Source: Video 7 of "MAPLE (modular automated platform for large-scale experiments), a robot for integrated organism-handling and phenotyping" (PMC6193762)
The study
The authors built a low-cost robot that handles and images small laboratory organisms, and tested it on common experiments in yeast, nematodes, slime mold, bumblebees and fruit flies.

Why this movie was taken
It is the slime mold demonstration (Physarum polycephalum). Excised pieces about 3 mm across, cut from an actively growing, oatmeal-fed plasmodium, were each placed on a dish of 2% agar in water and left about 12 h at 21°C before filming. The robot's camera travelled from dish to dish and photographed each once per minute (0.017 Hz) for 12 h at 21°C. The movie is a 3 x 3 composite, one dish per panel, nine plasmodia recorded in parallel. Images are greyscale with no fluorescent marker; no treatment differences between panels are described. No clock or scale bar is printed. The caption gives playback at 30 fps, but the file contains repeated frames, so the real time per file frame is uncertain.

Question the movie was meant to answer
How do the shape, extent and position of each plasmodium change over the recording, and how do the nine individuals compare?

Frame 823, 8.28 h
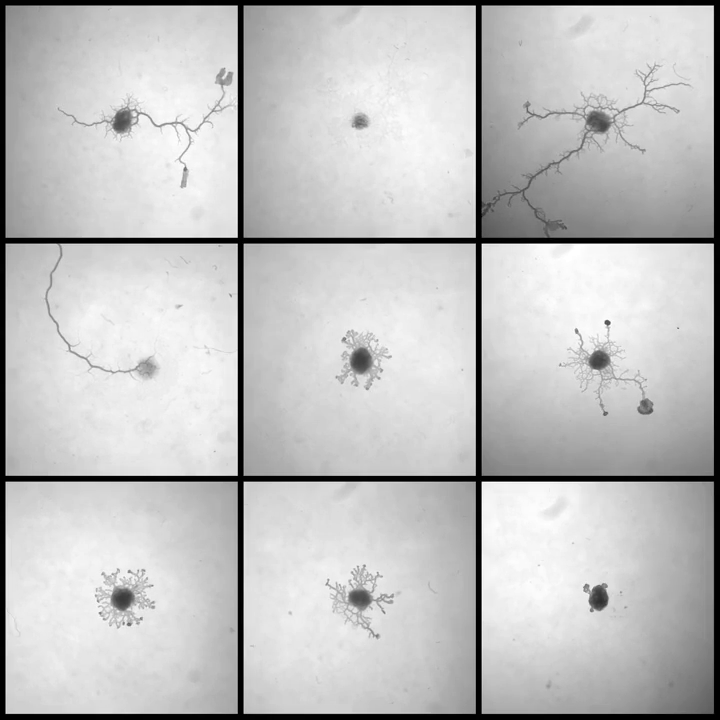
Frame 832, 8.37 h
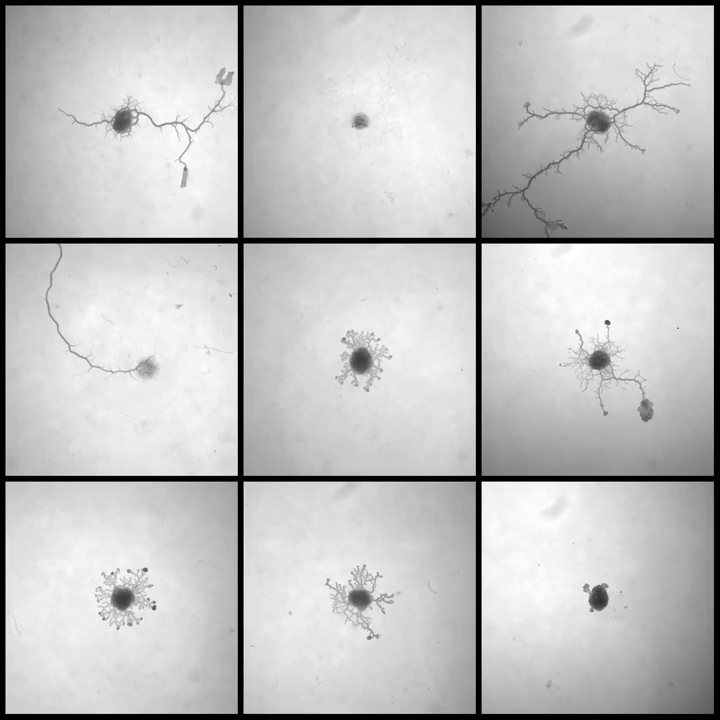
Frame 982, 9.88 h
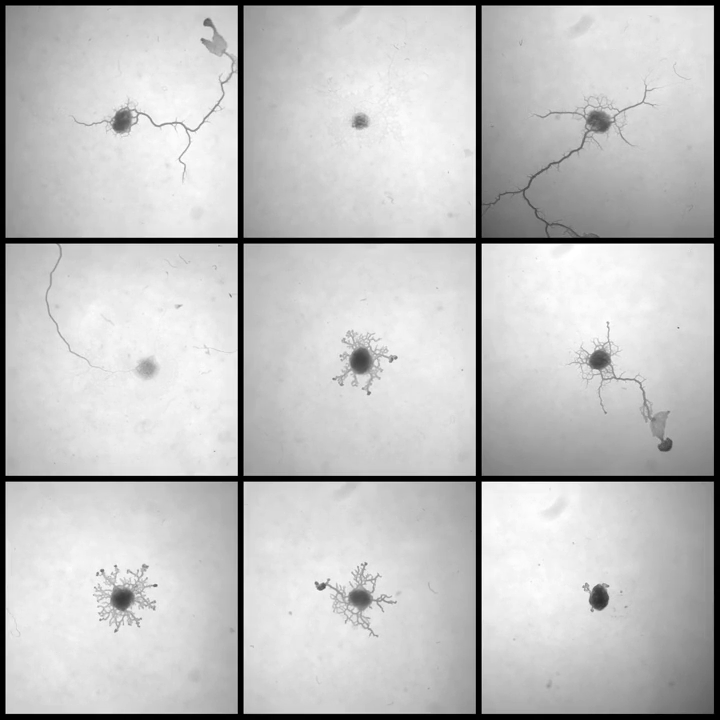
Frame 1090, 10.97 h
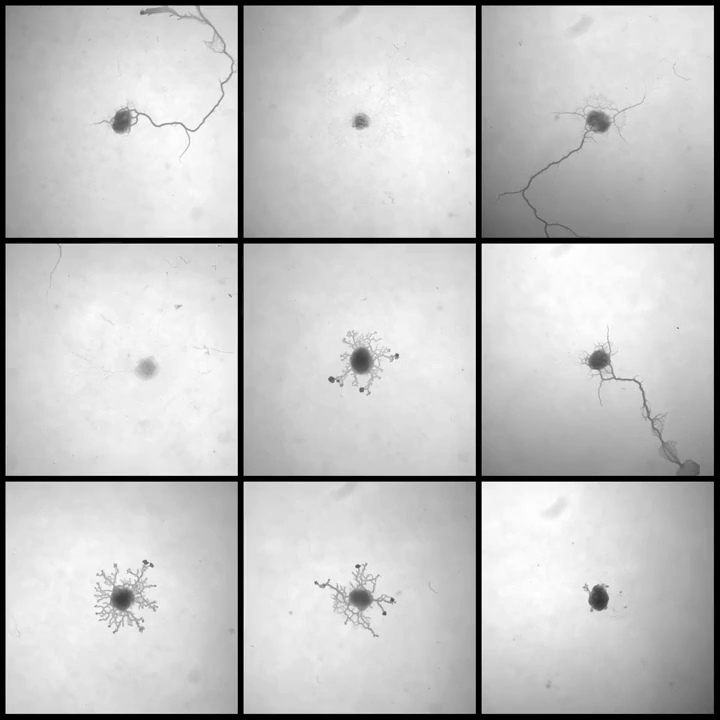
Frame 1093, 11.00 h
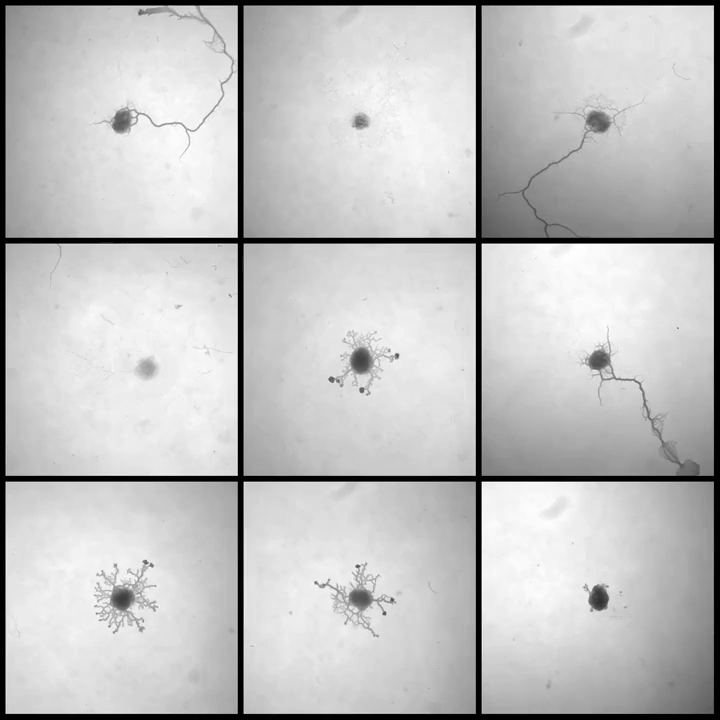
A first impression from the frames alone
Slow store-and-release pulses: the trunk fills as the front pales, then thins as a new bud bursts out, about once every 45-60 minutes or longer. Seen: the middle-right trunk thickens before each new bud (about 8.1, 9.05, 9.8 and 10.5 h) and thins as the bud fills. The next release is late (about 11.6 h). Top right's trunk also thickens, thins and refills about hourly. Known: actomyosin contractions have a period of one to two minutes, so they cannot directly set this pace. Inference: the vein network may act as a slow capacitor, with a yield threshold at the front that falls and recovers over tens of minutes (cortical weakening and re-stiffening, or slow vein-tone regulation). The anti-phase between vein and front is the interesting part. The irregular intervals suggest a threshold (relaxation) process rather than a clock.

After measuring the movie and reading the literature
Slime mold advances in bursts that drain its body
In seven of nine dishes, and marginally in an eighth, slime molds on plain agar advanced in bursts (typically every 30 to 45 minutes where countable) during which the older body lost density; in the one dish measured part by part, it refilled while the tip paused.

A Physarum plasmodium is one giant cell whose veins shuttle cytoplasm back and forth every minute or two. The first reader noticed that the trunk of the middle-right one seems to fill while its front pales and to empty when a new bud bursts out.

What fails, first. One of the three trunks named, top right, does not pass alone (p=0.20). One of eight active dishes is marginal. The density budget does not close, and the fourth burst and pause, with the front leaving the frame, run contrary at the front. No cause could be tested: one image a minute shows neither flow nor vein diameter.

The core observation holds. After correcting each frame for uneven lighting, the middle-right front advances in bursts near 8.0, 9.0, 9.7 and 10.4 h with almost no new ground between. Trunk density runs opposite to growth there (-0.87) and in the top-left dish (-0.84). Pooled older-body density falls during growth clearly in 7 of 9 dishes and not at all in the dormant one; 52 of 68 bursts in six dishes show a loss of at least 10%, though the centre dish shows it in only 3 of 9. Lighting steps hit all dishes together, but bursts are not synchronised between dishes, and newly covered ground cannot be an alias of faster contractions.

The picture needs correcting. The trunk is mostly a pipe: in burst 1 the measured segments lost 4 units while the core and side veins lost 129 and the front gained 111. In 3 of 4 pauses the front paled while the body regained density, covering about half to nine tenths of that gain, so return flow is likely in this dish and untested elsewhere. The trunk refills quickly and then plateaus, with no steady filling to a trigger. Median intervals are 31-45 min.

Best reading: growth comes in pulses fed by the older body. The anti-phase is close to what volume conservation demands; what makes growth intermittent is open. A yield threshold is not excluded, but burst size does not clearly predict the next gap in any single dish, gap-to-size relations have opposite signs in two dishes, and drift with time could produce the pooled trend.

The source paper names 'rhythmic cytosolic pumping' in a caption; Figure 1D shows only a still and a time-coded outline. The nearest paper opened shows front growth bursts and growth of one region at another's expense; vein cycles of 20 min and veins as capacitors are also in print. What is left is a longer, replicated record of draining bursts: a new case of a known kind. Imaging vein diameter and flow every few seconds would show which end leads.

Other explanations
1. Illumination or exposure artefact: under 2%. Global steps exist, but dishes are out of phase, corrected empty agar is flat and the dormant dish is null. The top-right empty patch at -0.41 is a blemish.
2. Aliasing of the 1-2 min shuttle rhythm by 1-min sampling: about 3% for the bursts, since cumulative new area cannot alias and fast jitter rides on the slow plateaus. Small rapid trunk fluctuations may well be aliased.
3. Trivial mass balance: about 85% likely to account for the anti-phase itself; it does not explain why growth is pulsed.
4. Slow intrinsic rhythm of tone or metabolism: about 45%. For: gap CV 0.15-0.23 in 3 of 6 dishes. Against: CV 0.49-0.69 in the other 3, and lengthening gaps in 2. Not tested by perturbation.
5. Front yield threshold: about 25%; evidence as above.
6. Vein pruning: accounts for the long decline in upstream OD, not for the repeated refilling.

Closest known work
NEAREST OPENED: PMC8782570 (Fleig et al. 2022; passages). A locomotion front grows at 45-55 min, stagnates, then has small bursts at 67 and 72 min linked to a contraction mode; one region grows at another's expense. Same: pulsed front growth and redistribution. Left as new: repeated draining of the older body with bursts mostly 30-60 min apart over 12 h in several dishes, plus, in one dish, refilling while the front pales.
PMC10234634 (Marbach et al. 2023; passages): volume-coupled veins, adaptation over 10-100 min, 'rarely observed long cycles' of typically 20 min. Differs: not tied to front bursts.
PMC6478327 (Oettmeier and Dobereiner 2019; passages): veins as capacitors and a low-pass filter. Differs: about 1.3 min contractions, steady locomotion.
PMC6817824 (Patino-Ramirez et al. 2019; passages): cyclic covered area; 'pulsatile' there means re-exploring old ground.
PMC11528663, PMC10667701, PMC8789834 (passages): no such cycle in the passages returned.
Recalled, not opened and not found by search: Kuroda et al. 2015, J Exp Biol, long-period rhythms of about 20 +/- 10 min in speed and shape. If recalled correctly, slow pulsed locomotion is already known and the remaining novelty is small.

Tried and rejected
Uniform-gain OD correction left illumination steps in the total; replaced by per-frame cubic background fits. Trunk width: unresolved. Top-right lower trunk alone: not significant, empty control -0.41. Middle-left whole-body test: marginal. Size predicting next gap: pooled positive, confounded, 0 of 6 clear alone; preceding gap against size has opposite signs in two dishes. Density budget: does not close; burst 4 and pause 4 contrary at the front. Cross-dish synchrony: none. Plateau spectra: too short and undersampled. Video 6 as replicate: too short. Not run for lack of calls: compartment budgets in dishes other than middle right. Cannot be run on this movie: flow, diameter, perturbation. All ten literature searches used.

